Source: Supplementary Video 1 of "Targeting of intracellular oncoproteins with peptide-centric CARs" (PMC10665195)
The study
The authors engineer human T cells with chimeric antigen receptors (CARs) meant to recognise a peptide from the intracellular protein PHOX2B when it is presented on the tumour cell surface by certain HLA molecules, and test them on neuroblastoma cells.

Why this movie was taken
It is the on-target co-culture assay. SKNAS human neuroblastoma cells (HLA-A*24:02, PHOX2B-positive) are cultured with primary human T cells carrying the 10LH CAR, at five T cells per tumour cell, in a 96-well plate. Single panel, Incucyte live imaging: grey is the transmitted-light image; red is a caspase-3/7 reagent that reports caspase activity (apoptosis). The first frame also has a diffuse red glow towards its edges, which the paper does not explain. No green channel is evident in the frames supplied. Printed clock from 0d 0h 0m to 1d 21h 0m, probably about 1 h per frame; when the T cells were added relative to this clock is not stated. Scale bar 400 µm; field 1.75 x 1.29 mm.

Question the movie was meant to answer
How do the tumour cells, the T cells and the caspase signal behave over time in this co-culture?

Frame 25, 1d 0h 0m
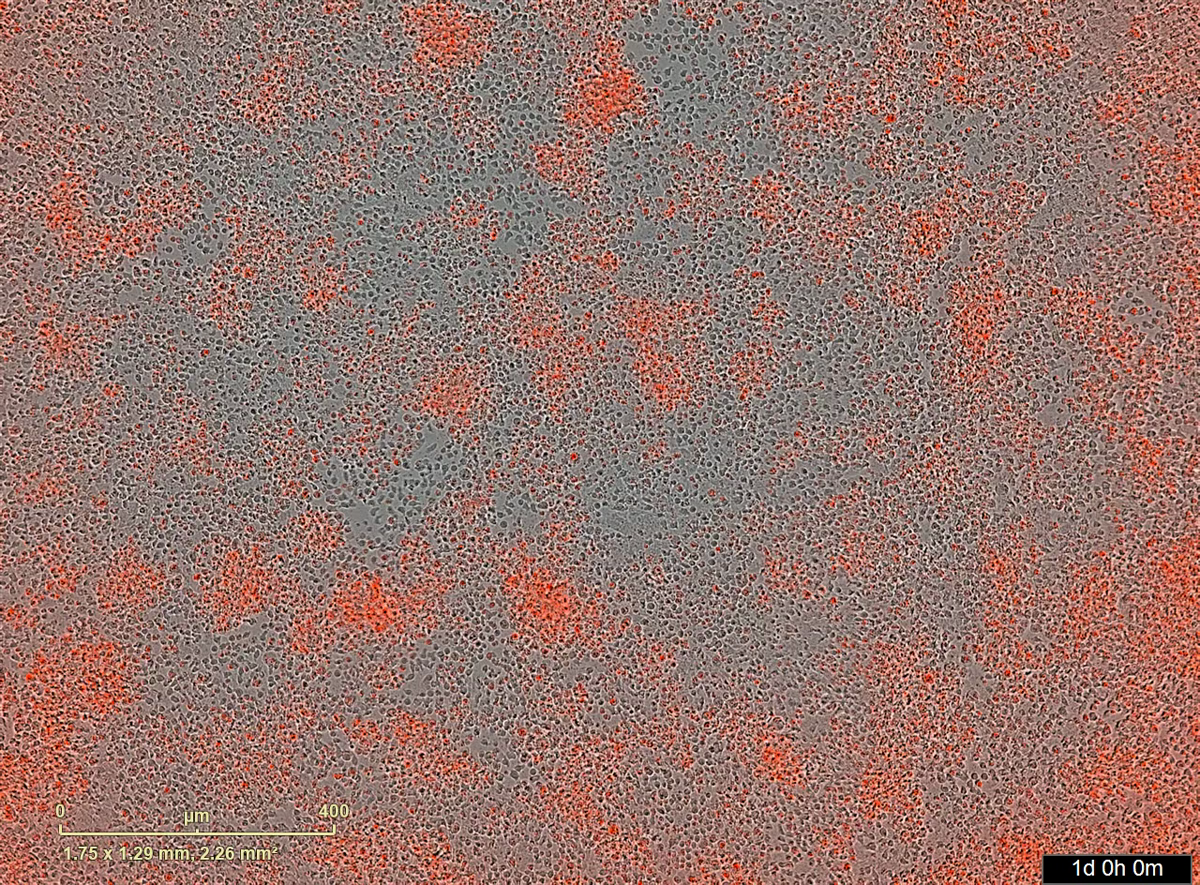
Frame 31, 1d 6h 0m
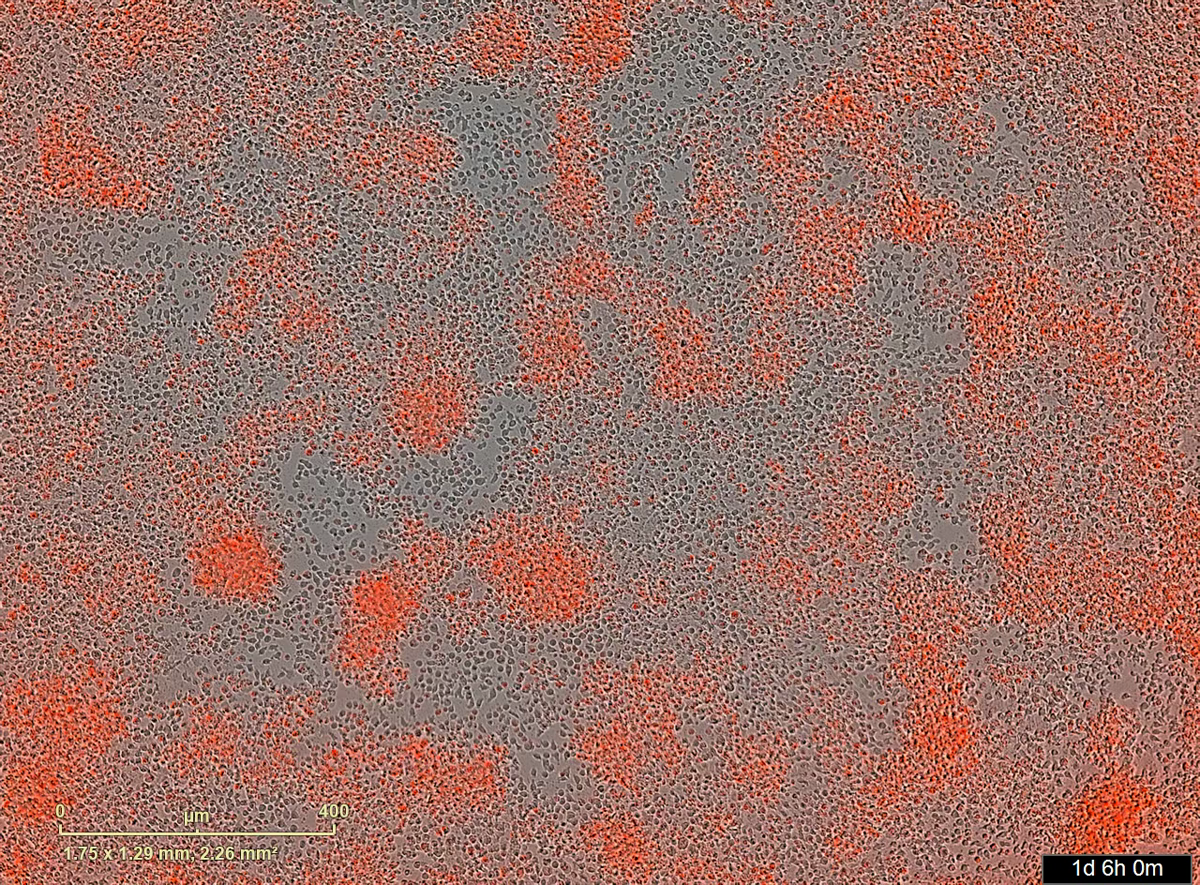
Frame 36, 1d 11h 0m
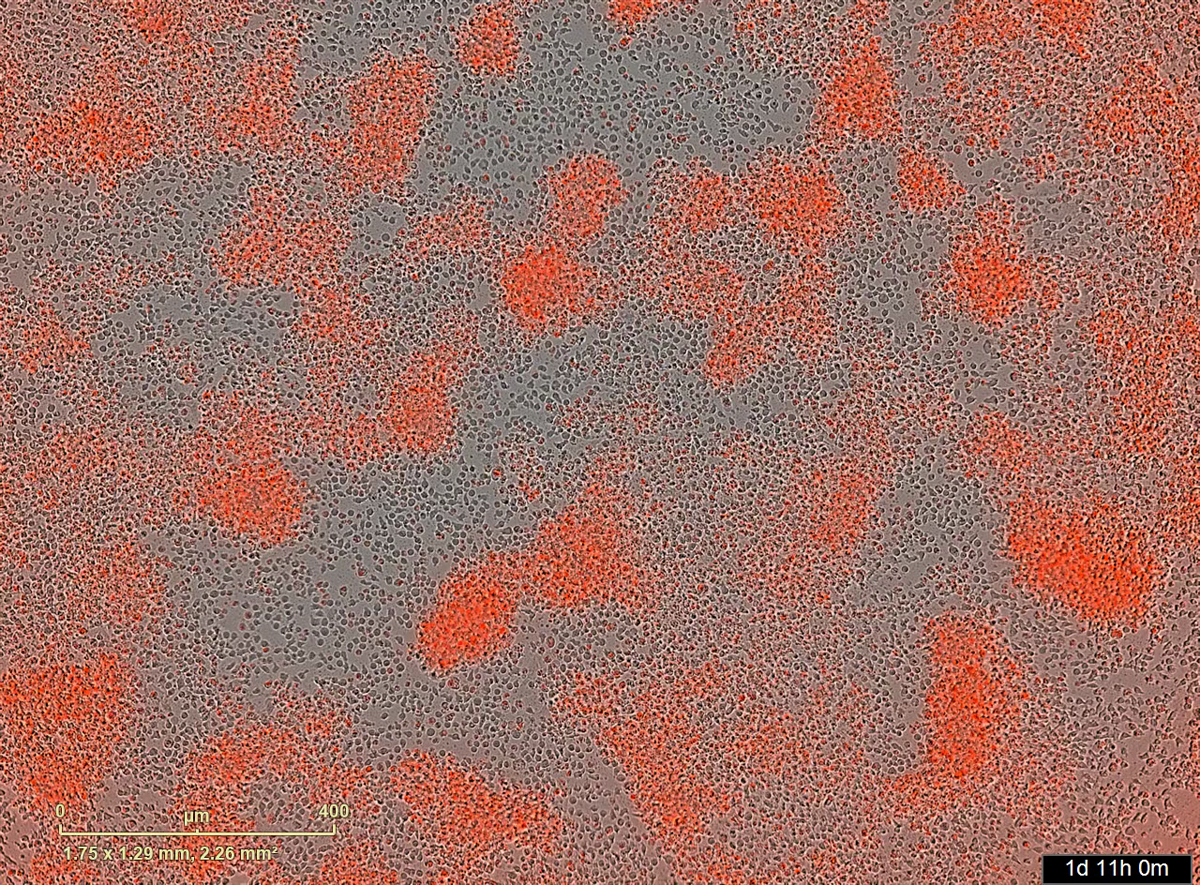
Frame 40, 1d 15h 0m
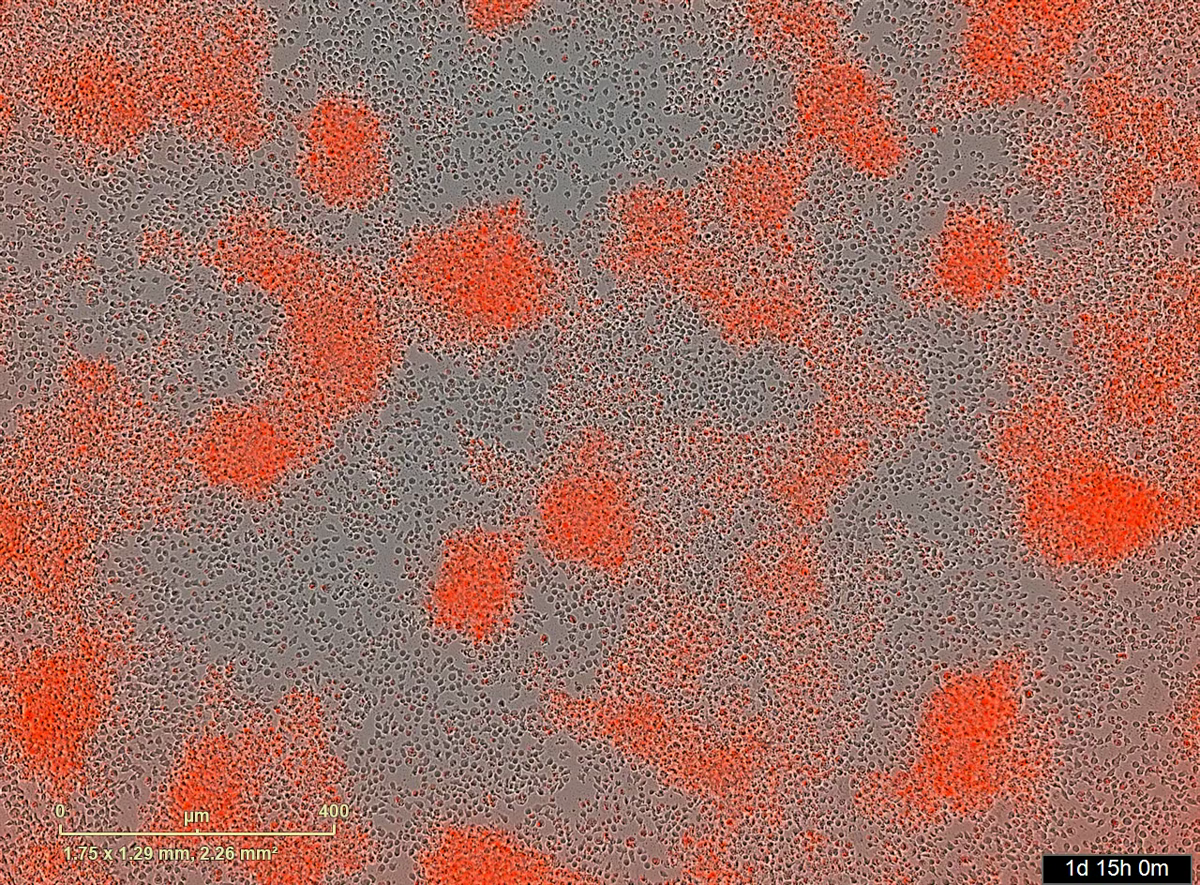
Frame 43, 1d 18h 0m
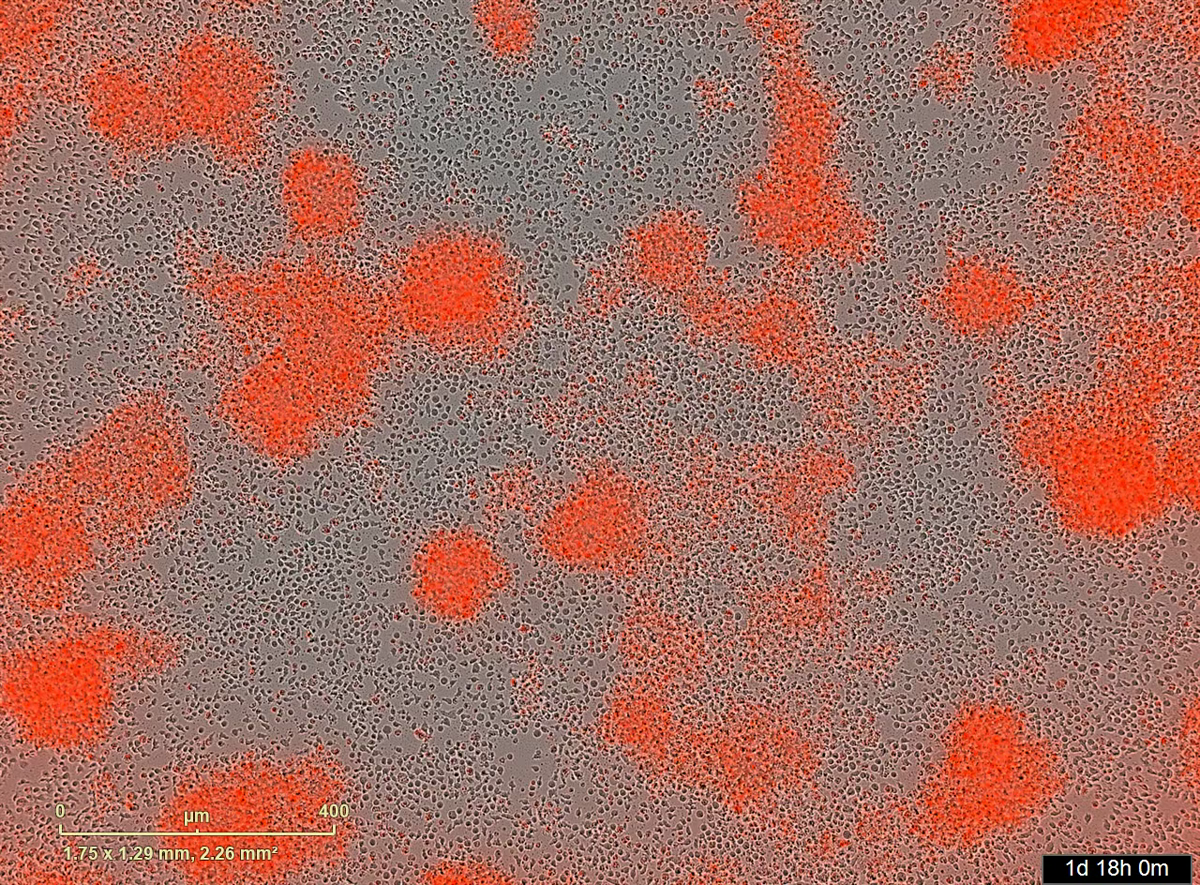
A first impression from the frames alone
Caspase-positive cells may be too numerous and too T cell-like to be only dying tumour cells. Seen: from about 19 to 36 h broad patches contain very many individually positive small round cells, similar in size to neighbouring negative cells. Many are dim, and the patches stay cohesive and mobile. Known: T cells were added at five per tumour cell, so tumour cells are the minority; T cells can die after activation, and activated living lymphocytes have been reported to show caspase-3 activity without dying. Inference: a substantial share of the signal may be activated or dying CAR T cells clustered around antigen, so the reporter may partly map T cell engagement and not only tumour killing. Fragmentation of one tumour cell into several positive bodies is the main alternative.

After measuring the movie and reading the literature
Cell-death dye may also mark dying T cells
When engineered T cells attack neuroblastoma cells, the red cell-death dye lights up crowds of small round bodies, but their number fits the tumour cells and their fragments about as well as it fits T cells, so the movie cannot say whose death the late red shows.

What would settle this, a lineage label with a membrane-integrity dye, is absent, and the one count that can be made does not show an excess over tumour cells. The late signal therefore cannot be assigned.

The sight itself is real. From about 19 h the on-target co-culture fills with cohesive patches of small caspase-positive bodies, many dim and resembling the lymphocytes around them. Positives rise from 1,516 per mm2 in frame 20 to about 2,100 in frame 28 and then level off, while red intensity keeps rising. In the single antigen-negative movie the count falls to 289 by frame 28 and no patches form, though it climbs again to 556 at the end.

The Methods imply about 1,560 seeded tumour cells and 7,800 T cells per mm2 (well area assumed). Calibrating the counter on synthetic images puts the late density at roughly 2,100 to 3,500, or 1.3 to 2.3 bodies per seeded tumour cell, within reach of apoptotic fragmentation. Density within patches, about 3,300 per mm2, is what results if all tumour cells gather into the half of the area that patches cover. Such gathering is expected: CAR T clusters envelop tumour cells and carry them (PMC6891905). The paper's GFP curve shows SKNAS cells being lost over the same hours.

One finding supports part of the idea. As T cells arrive, 965 to 1,177 small positives per mm2 appear in 2 of 2 movies, from 6 to 53 before. In an enlarged SW620 view the large tumour cells look mostly negative (not counted), and they go on growing in the paper's assay. The simplest inference is that the reagent also marks T cells dying or stressed on addition. Staining of existing debris is an alternative, since reagent timing is not stated. Late spots are the same size as these early ones, which leaves a T cell share open.

Whether antigen drives more T cells into the positive class is untested. Hourly frames are too far apart: image matching is at chance in red and grey areas, though it detects still cells in a control frame.

The paper describes the readout as T cell clustering and cleaved caspase and measures tumour loss separately by GFP, so its killing claim does not rest on red alone. I found no discussion of T cell caspase. Caspase-3 in living activated T cells and programmed death of CAR T cells are published. This is a fair caution about a known ambiguity, not a new effect.

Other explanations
1. On-target activation-induced death or fratricide of CAR T cells as the main source: about 20%. For: small bodies, nominal T cell excess, antigen dependence, red still rising late. Against: tumour input is enough to explain the counts; no lineage marker.
2. Living activated T cells with non-lethal caspase-3 activity as the main source: about 5%. For: reported in mouse CD8 cells, including with a fluorogenic substrate (PMC3008739). Against or untested: no viability dye. Block matching between hourly frames gave only chance-level similarity in red and grey areas alike (about 0.17-0.19 against 0.17-0.18), although it detected static cells in other2 frame 1 (0.57 against 0.20). It says nothing about viability here.
3. Blur or haze spilling onto negative neighbours in thick clusters: real contributor to the diffuse red and some dim cells, but isolated positives remain after local background subtraction. As sole cause: under 5%.
4. Reagent background or display scaling: under 5%; the second movie, with the same layout and similar frame 1 glow, ends near zero. Its overlay settings cannot be verified.

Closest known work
Nearest: PMC3008739 (opened): antigen-stimulated mouse CD8 T cells show active caspase-3, by antibody and fluorogenic substrate, without death. Same: antigen-linked caspase signal in T cells. Differs: TCR, mouse, lineage and viability measured, no tumour.
PMC6045821 (opened): CAR T cells upregulate Fas, FasL, DR5 and TRAIL and undergo programmed death resembling activation-induced death, independently of antigen. Differs: mouse in vivo over days, no caspase imaging seen in the passages read.
PMC6891905 (opened): CAR T clusters merge, envelop tumour cells, and lift and carry them; notes that bulk enzyme-release assays cannot separate target from effector death. Differs: no claim, in the passages read, about caspase-positive T cells.
PMC10837176 (opened): labels target and effector cells separately with Annexin V imaging, the kind of test missing here.
PMC9313125 (search abstract only): fratricide among MSLN CAR T cells.
Left as new: only the count of early positives in these two movies, an assay caution and not a new biological effect.

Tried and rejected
Hourly block matching to tell still (dead) from motile (living) red areas: uninformative. Whole-frame registration failed in main. Phase-grain size: 6.7-7.1 um in red and grey areas alike, but controls vary little too (5.9-7.1), so it cannot separate T cells from fragments. Counting against seeded tumour number, the first reader's own test: inconclusive and not in favour of excess, 1.3-2.3 bodies per seeded tumour cell after calibration. The idea that red rises only after tumour cells are gone was rejected on the GFP curve.

